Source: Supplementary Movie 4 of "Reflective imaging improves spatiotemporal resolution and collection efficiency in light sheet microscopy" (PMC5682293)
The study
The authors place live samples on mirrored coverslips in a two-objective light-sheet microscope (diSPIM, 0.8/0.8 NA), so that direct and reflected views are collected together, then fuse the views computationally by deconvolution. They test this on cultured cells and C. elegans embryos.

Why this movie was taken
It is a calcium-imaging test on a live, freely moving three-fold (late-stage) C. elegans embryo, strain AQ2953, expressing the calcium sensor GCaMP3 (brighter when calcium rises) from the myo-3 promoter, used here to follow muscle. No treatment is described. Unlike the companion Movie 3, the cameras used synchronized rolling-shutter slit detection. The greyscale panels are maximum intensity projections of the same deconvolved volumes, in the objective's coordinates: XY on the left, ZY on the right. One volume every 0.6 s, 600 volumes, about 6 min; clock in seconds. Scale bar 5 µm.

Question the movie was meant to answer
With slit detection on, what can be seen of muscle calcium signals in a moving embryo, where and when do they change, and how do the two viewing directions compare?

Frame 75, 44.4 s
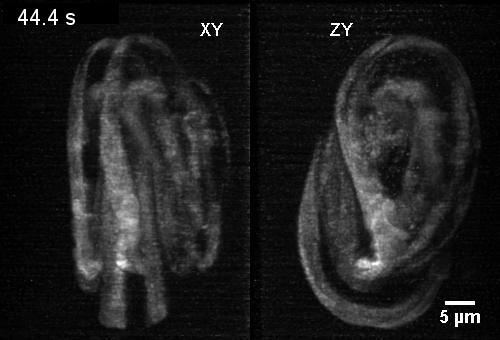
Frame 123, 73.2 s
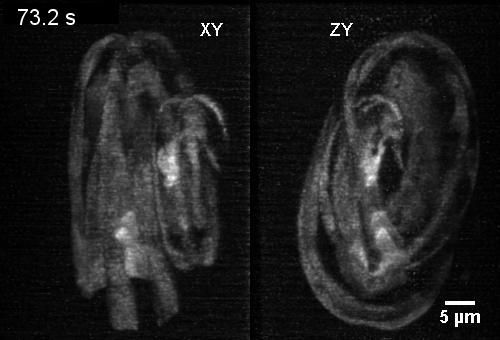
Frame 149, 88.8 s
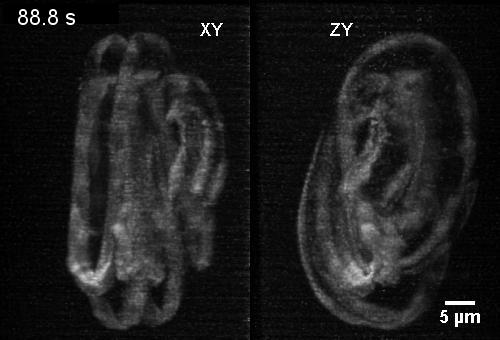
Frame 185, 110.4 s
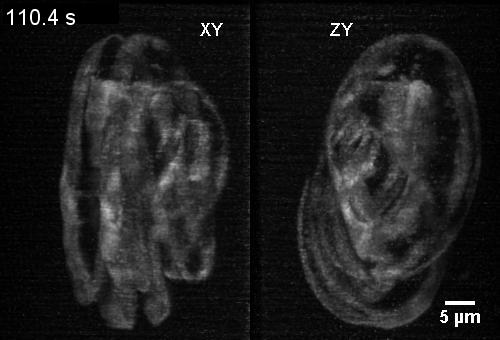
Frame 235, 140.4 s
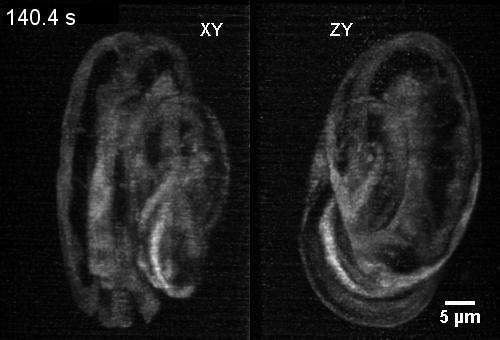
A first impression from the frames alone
Calcium keeps returning to tight bends while the body threads past: a hot spot tied to curvature, perhaps not to particular cells. Seen: muscle at a lower bend is repeatedly among the brightest in the embryo (about 45-59, 88-101, 125-146, 172-198, 245-265 and 334-343 s), and tight upper inner bends glow near 24-34 and 107-123 s. The gentle outer arc at the upper pole stays dim in nearly all sampled frames. Over much of this time strip boundaries slide many µm. Inference: a worm threading through a bend fixed in the eggshell needs successive cells to contract as they enter it, so a wave travelling along the body would look stationary here. Curvature-sensing feedback could produce this. Alternatively, shortening, crowding and overlap of sensor at a crease raise brightness without calcium, and the lower bends may not all be the same bend.

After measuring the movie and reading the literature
Muscle flashes at embryo bends come and go
In a worm embryo folded inside its eggshell, muscle calcium often lights up on the inside of a bend, but in at least three of six such episodes it came or went while the bend was still there, so a bend alone does not keep the signal on.

The tests this claim most needs cannot be run on these projections: following individual muscle cells through a bend, and dividing by the red reference that the strain carries but the movie omits. What follows says what is seen; cause is inferred.

A late C. elegans embryo lies folded in its eggshell. The first reader saw muscle calcium return to tight lower bends and suggested a hot spot tied to curvature rather than to cells. All six named lower bouts are real, and the inner lower zone exceeds 2.2 times the embryo median in 45% of sampled frames, against 0-4% at the poles and inner upper zone. A brighter time-average there may contribute.

The six bouts do not behave alike. In three the signal switches while the fold is still present. The 43-60 s bend fades from 161-183 to 102-110 although its curvature is no lower. The 125-146 s arc pulses twice, though it is gentle rather than tight and changes shape between pulses. The 338 s crease lights for about 8 s within a fold visible for far longer. In one, 88-102 s, activity leaves the bend up a limb, partly carried by sliding tissue. Two favour the first reader: lower right bends flicker but recur for about 26 s, and a strip that appears with the loop at 244-247 s stays bright to about 261 s. Thus bending alone does not keep calcium high, but sustained activity at some bends is not excluded.

Across the embryo, 22-25% of hot pixels lie in the most curved fifth, near chance, and the curvature correlation is no better than with maps from other times. The estimator separates a known bend from a limb, but overlap weakens it. Against my reading, high-curvature pixels are modestly brighter within each zone, and one held bend shows rho 0.56.

In Movie 3 one upper bend lights and then goes dark in place; this is the paper's Fig. 2c wave. Supplementary Figs. 2 and 3 add no curvature information.

The best account is ordinary muscle activity on the inside of bends. In adults of this strain, calcium is locked to curvature, GFP controls are flat, and proprioception was already proposed (PMC4277086). What is left is the same kind of event in two embryos, one already drawn in the source. The one earlier embryo calcium paper cited was not available to read. Nothing here needs a new mechanism.

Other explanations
1. Curvature feedback that keeps a hot spot at the bend while cells pass (about 10%). For: lower zone bright in 45% of frames; bouts d and e; rho 0.56 in bout a; high-curvature pixels slightly brighter in several zones. Against: 3 of 6 bouts switch with the fold present; 1 of 6 leaves it; no embryo-wide association above time-shifted maps. The required test (following cells through a bend) could not be run. Proprioception as part of normal muscle drive is not excluded.
2. Crowding of sensor at a crease as main cause (about 10%). For: shortening concentrates sensor; no red channel; crease shape in bout f changes as it lights (correlation 1.00 to 0.37, partly because brightness alters the pattern). Against: maximum projections do not sum overlap; bout a fades at equal or higher curvature; adult GFP controls flat.
3. Position effect of imaging or deconvolution: time-averaged XY is brighter low-centre and may contribute to the 45% figure; it cannot make changes over 1-3 s at a fixed place.
4. The same cells firing repeatedly: not excluded.

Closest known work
PMC4277086 (opened), the nearest: made strain AQ2953; adult muscle GCaMP3 is locked to curvature, activation about 45 degrees ahead of peak curvature, GFP controls flat, proprioception proposed. What is left as new: only that bend-side flashes are also seen in one (here) plus one (Movie 3) late embryo in the eggshell, already visible in the source figure.
PMC5682293 (source, opened): embryo muscle waves, one starting at a bend; no curvature analysis in passages read.
PMC9448323 (opened): late embryos make travelling dorsoventral bends; posture, with no muscle calcium in passages read.
PMC6010301 (search listing only): head-steering proprioception.
Ardiel et al. 2017 (prior embryo calcium imaging, cited) was not found and not read, so embryo priority is unchecked.

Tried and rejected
Ridge-skeleton curvature vs brightness and structure-tensor curvature with time-shift nulls: no association beyond place in most panels (one exception: M4 XY at the coarser scale, residual rho 0.024 against null maximum 0.018); overlapping strips limit both. In a check high-curvature pixels were modestly brighter in every zone (e.g. 1.56 vs 1.44), and in ZY the top decile had more hot pixels (0.127 vs 0.068-0.095), which goes against my reading though the time-shuffle null was no lower. ZY values at y>290 in a check contain the scale bar. Template matching partly follows brightness. Fixed-window curvature is noisy where the body moves. Landmark at frame 185 jumped and was dropped. A guessed PMC id was an unrelated paper. My first draft generalised 'leaves the bend' from one bout; counting all six narrowed it.

